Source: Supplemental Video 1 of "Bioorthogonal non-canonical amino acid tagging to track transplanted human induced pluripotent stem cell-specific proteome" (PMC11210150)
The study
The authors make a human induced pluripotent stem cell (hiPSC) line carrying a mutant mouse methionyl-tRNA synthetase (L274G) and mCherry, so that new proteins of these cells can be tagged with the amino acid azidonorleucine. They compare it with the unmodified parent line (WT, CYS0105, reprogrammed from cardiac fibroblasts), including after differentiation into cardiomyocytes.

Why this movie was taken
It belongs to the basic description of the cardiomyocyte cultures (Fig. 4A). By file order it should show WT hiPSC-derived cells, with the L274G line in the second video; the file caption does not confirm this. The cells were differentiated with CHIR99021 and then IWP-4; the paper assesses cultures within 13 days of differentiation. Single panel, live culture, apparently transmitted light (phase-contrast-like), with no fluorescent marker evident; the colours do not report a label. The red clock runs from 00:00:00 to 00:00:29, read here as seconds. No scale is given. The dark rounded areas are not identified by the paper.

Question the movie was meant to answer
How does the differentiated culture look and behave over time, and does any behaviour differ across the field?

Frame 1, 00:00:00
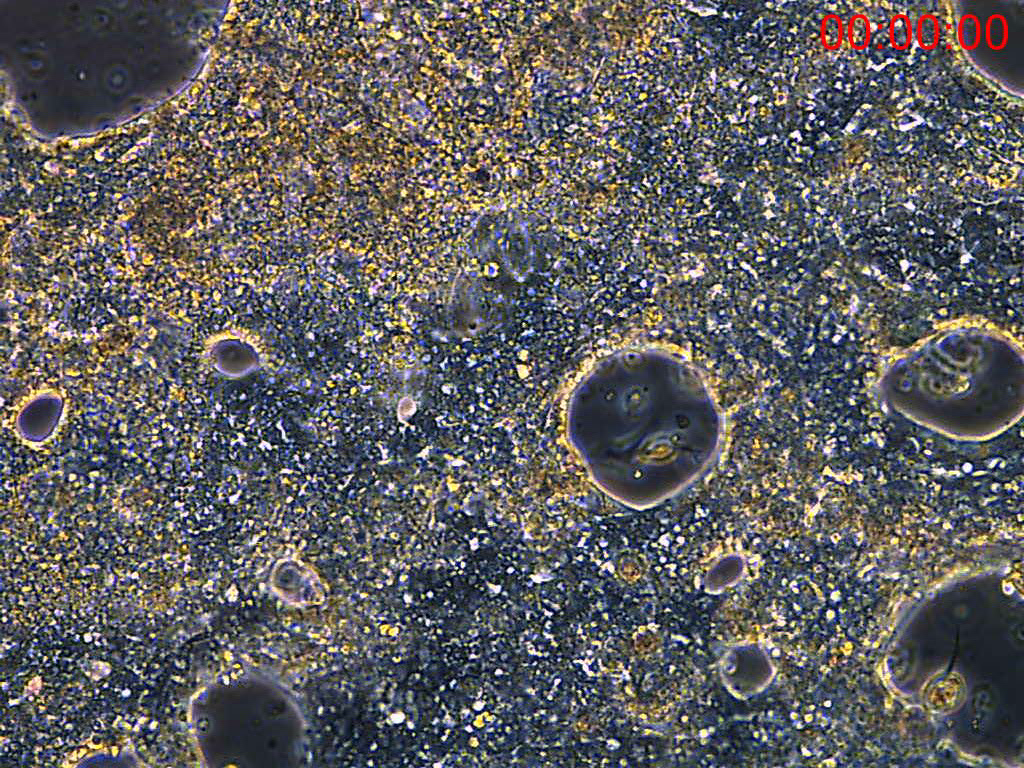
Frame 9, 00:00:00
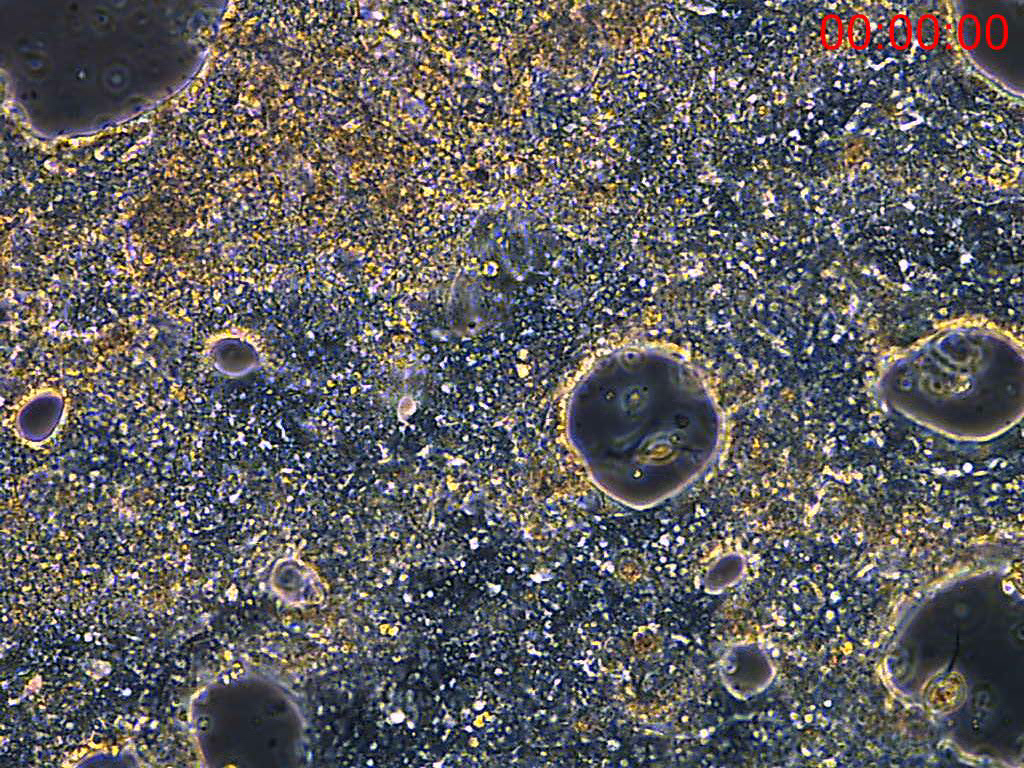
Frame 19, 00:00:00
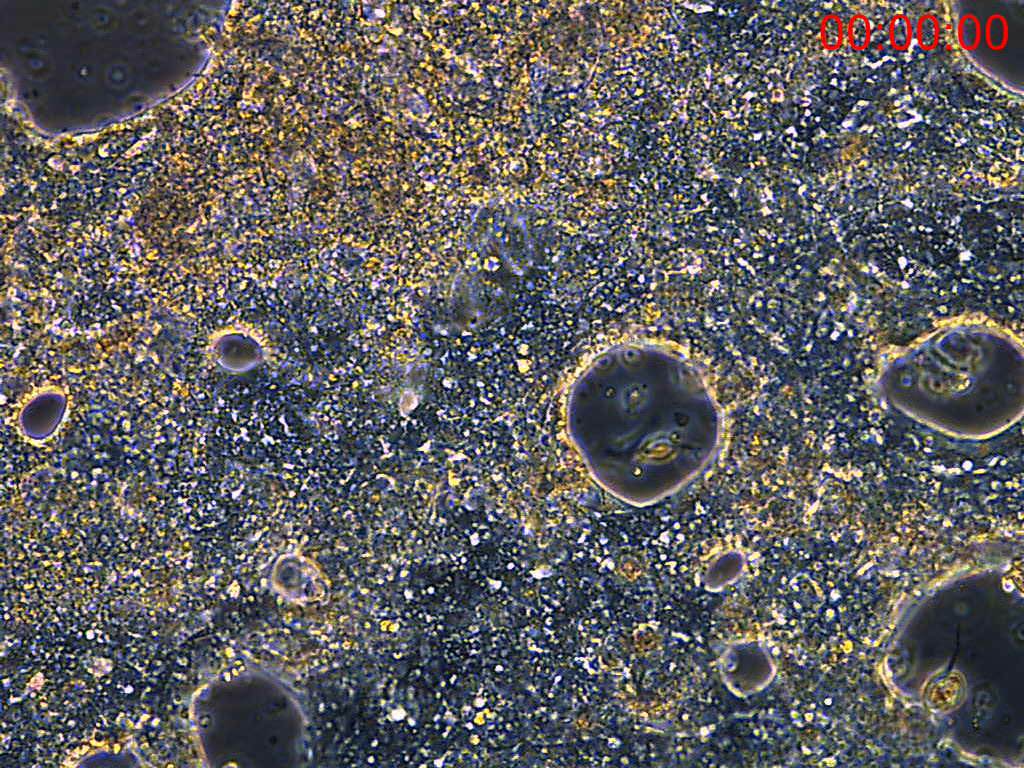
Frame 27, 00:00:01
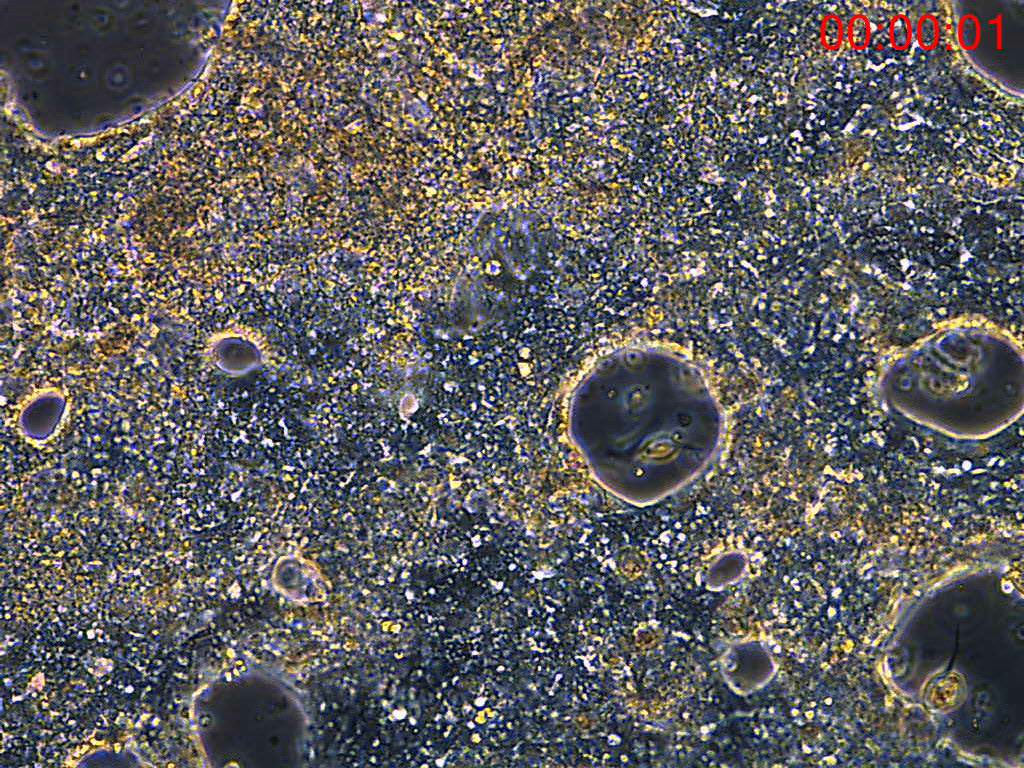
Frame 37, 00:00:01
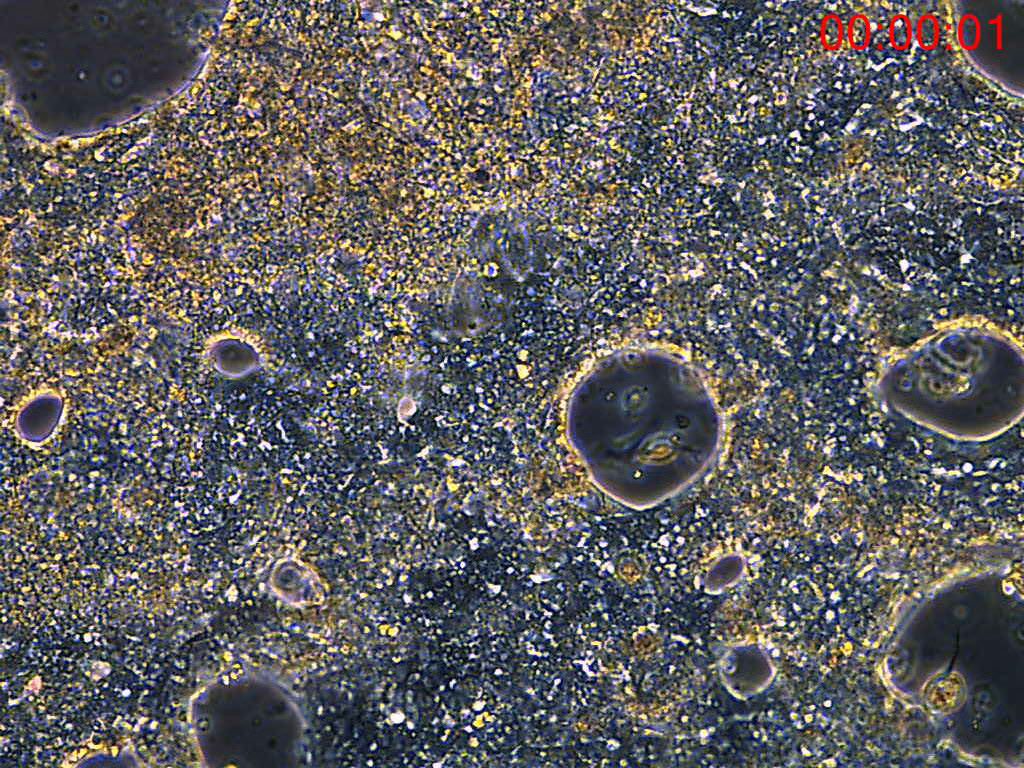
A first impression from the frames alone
The brisk return may be an active counter-pull by later-contracting tissue, with the slow creep as recovery from overshoot. Seen: in the kymograph, texture above the small left gap falls back quickly after each peak, sags to a low point, then creeps upward until the next fast pull. It has hardly any flat rest. The notes record a return no slower than the pull, and about 1% area loss to the sides and below while the upper tissue re-lengthens. Inference: early-firing upper tissue pulls first, and later-firing neighbours then shorten and stretch it back, possibly past its neutral position. The creep would then be viscoelastic recovery, not the towing by muscle outside the view that the notes favour. If so, displacement-based relaxation times from such cultures would partly measure neighbours' contraction instead of calcium removal. Passive towing remains a fair alternative.

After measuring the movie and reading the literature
Late-beating heart cells oppose early ones
In one sheet of beating stem-cell-derived heart muscle, the part that contracts first re-lengthens while its later neighbours are still shortening (18 of 18 beats measured), but the slow creep before the next beat looks more like a growing tow from outside the picture than elastic recovery.

What could not be tested comes first: there is no calcium, force or arrested rest position, and the tissue above the frame is out of sight. Motion and strain below are seen; causes are inferred. There is one field per culture.

The sheet beats every 1.53 s, and its parts do not beat together. Shortening enters from the top, peaks in the upper-middle tissue and spreads; the left edge, lower tissue and right side are shortest about a quarter of a second later. Times run from the peak of the tissue above the small left gap.

The reported motion is real. That tissue returns as fast as it is pulled (14.7 against 14.3 px/s), sinks to a low point at 0.64 s, then creeps up with almost no rest. In the first 0.17 s the upper core gains 0.93% area while edges, right and lower tissue lose 0.75-1.76%, in 18 of 18 beats. Passive recoil seems too small for most of this: late regions shorten more than twice as far below their mid-cycle size as they were stretched above it in 16-18 of 18 beats. Upper right does not (0 of 18). Active late contraction is therefore likely. Whether it drives the return is less sure, since about half of the return follows after the neighbours are shortest.

The creep as recovery from overshoot is not supported as the main cause here. It accelerates in 18 of 18 beats, and the upper core keeps lengthening in all of them. The top moves most, and the next contraction arrives there. A growing tow from above fits best. Against this, the mid-field recoils by 0.13% in 18 of 18 beats and 189 of 681 blocks shorten, so recovery may contribute.

The paper's other movie, a red-fluorescence field with pauses, does show the proposed sequence: 187-221 of 275 usable blocks pass rest in each of 9 beats; the centre is stretched about 3% while upper-right tissue is still shortened in 9 of 9; and recovery brakes in 196 of 201 blocks. No accelerating creep is seen there. Tracking is coarser and focus shifts are possible.

The source paper uses the movies only to show contraction. The nearest opened paper, PMC9299844, already reports neighbour-distorted motion on rigid plastic. What remains is a strain-resolved example. Displacement timing can mislead, with half-return later by strain in 164 of 379 blocks, but it agrees closely in 209, and in the core itself.

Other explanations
1. Recovery of over-stretched tissue drives the creep (about 12% as main cause). For: mid-field recoil in 18/18 beats, and a braking recovery in movie 2 (196 of 201 blocks). Against: the main-movie creep accelerates in 18/18 beats, and the upper core lengthens rather than recoils.
2. Slow relaxation of late tissue lets the sheet go (about 15% as main cause of the vertical creep; probably contributes sideways). For: upper right lengthens by 0.90% area during 0.77-1.10 s in 18/18 beats. Against: lower tissue is almost static (+0.04%) and the bottom row moves least.
3. Neighbours only recoil passively (about 20%). For: no force or calcium data; upper right fails the stricter test (0/18). Against: the other late regions pass it in 16-18 of 18 beats.
4. Stage shake, drift or focus change (under 5% for strain; displacement less secure because gap debris moves too). Against: opposite-sign strain in the same interval.

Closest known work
Nearest: PMC9299844 (opened in passages). hiPSC-CM monolayers on rigid glass or plastic show multiphasic motion despite identical action potentials, longer contraction and a blunted lusitropic response; a model of coupled unequal cells gives simultaneous shortening and elongation. Same: neighbours distort local motion and timing. Differs: the cause there is cell-to-cell heterogeneity with near-synchronous action potentials; here a mechanical wave crosses the field.
PMC7511828 (opened in passages): motion vectors in hiPSC-CM sheets; order and direction of motion alter speeds, fast and slow relaxation phases, centre 'may be passively stretched'. Differs: the passages read tie the phases to calcium handling.
PMC6895104 (opened in passages): displacement and strain mapping with propagation; no counter-pull in the passages read.
PMC10716988 (abstract only): early shortening then systolic rebound stretch of early-activated ventricular wall.
Left as new: only the strain-resolved example in these two cultures.

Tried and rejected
Gap debris as a fixed reference: it moves with the beat and some tracks jump. First movie-2 tracking with a 20 px search showed jumps; replaced by a 36 px search and 112 px windows. Plane-wave timing fit (R2 0.56) was worse than radial (0.71). Simple viscoelastic recovery as the main cause of the creep: disfavoured, though minor recoil is present. My first draft said most neighbours shorten further than recoil allows; upper right does not pass the stricter version (0/18). It also implied a general gap between strain and displacement timing; 209 of 379 blocks show little. No paper found that separates counter-pull from relaxation in this kind of sheet.

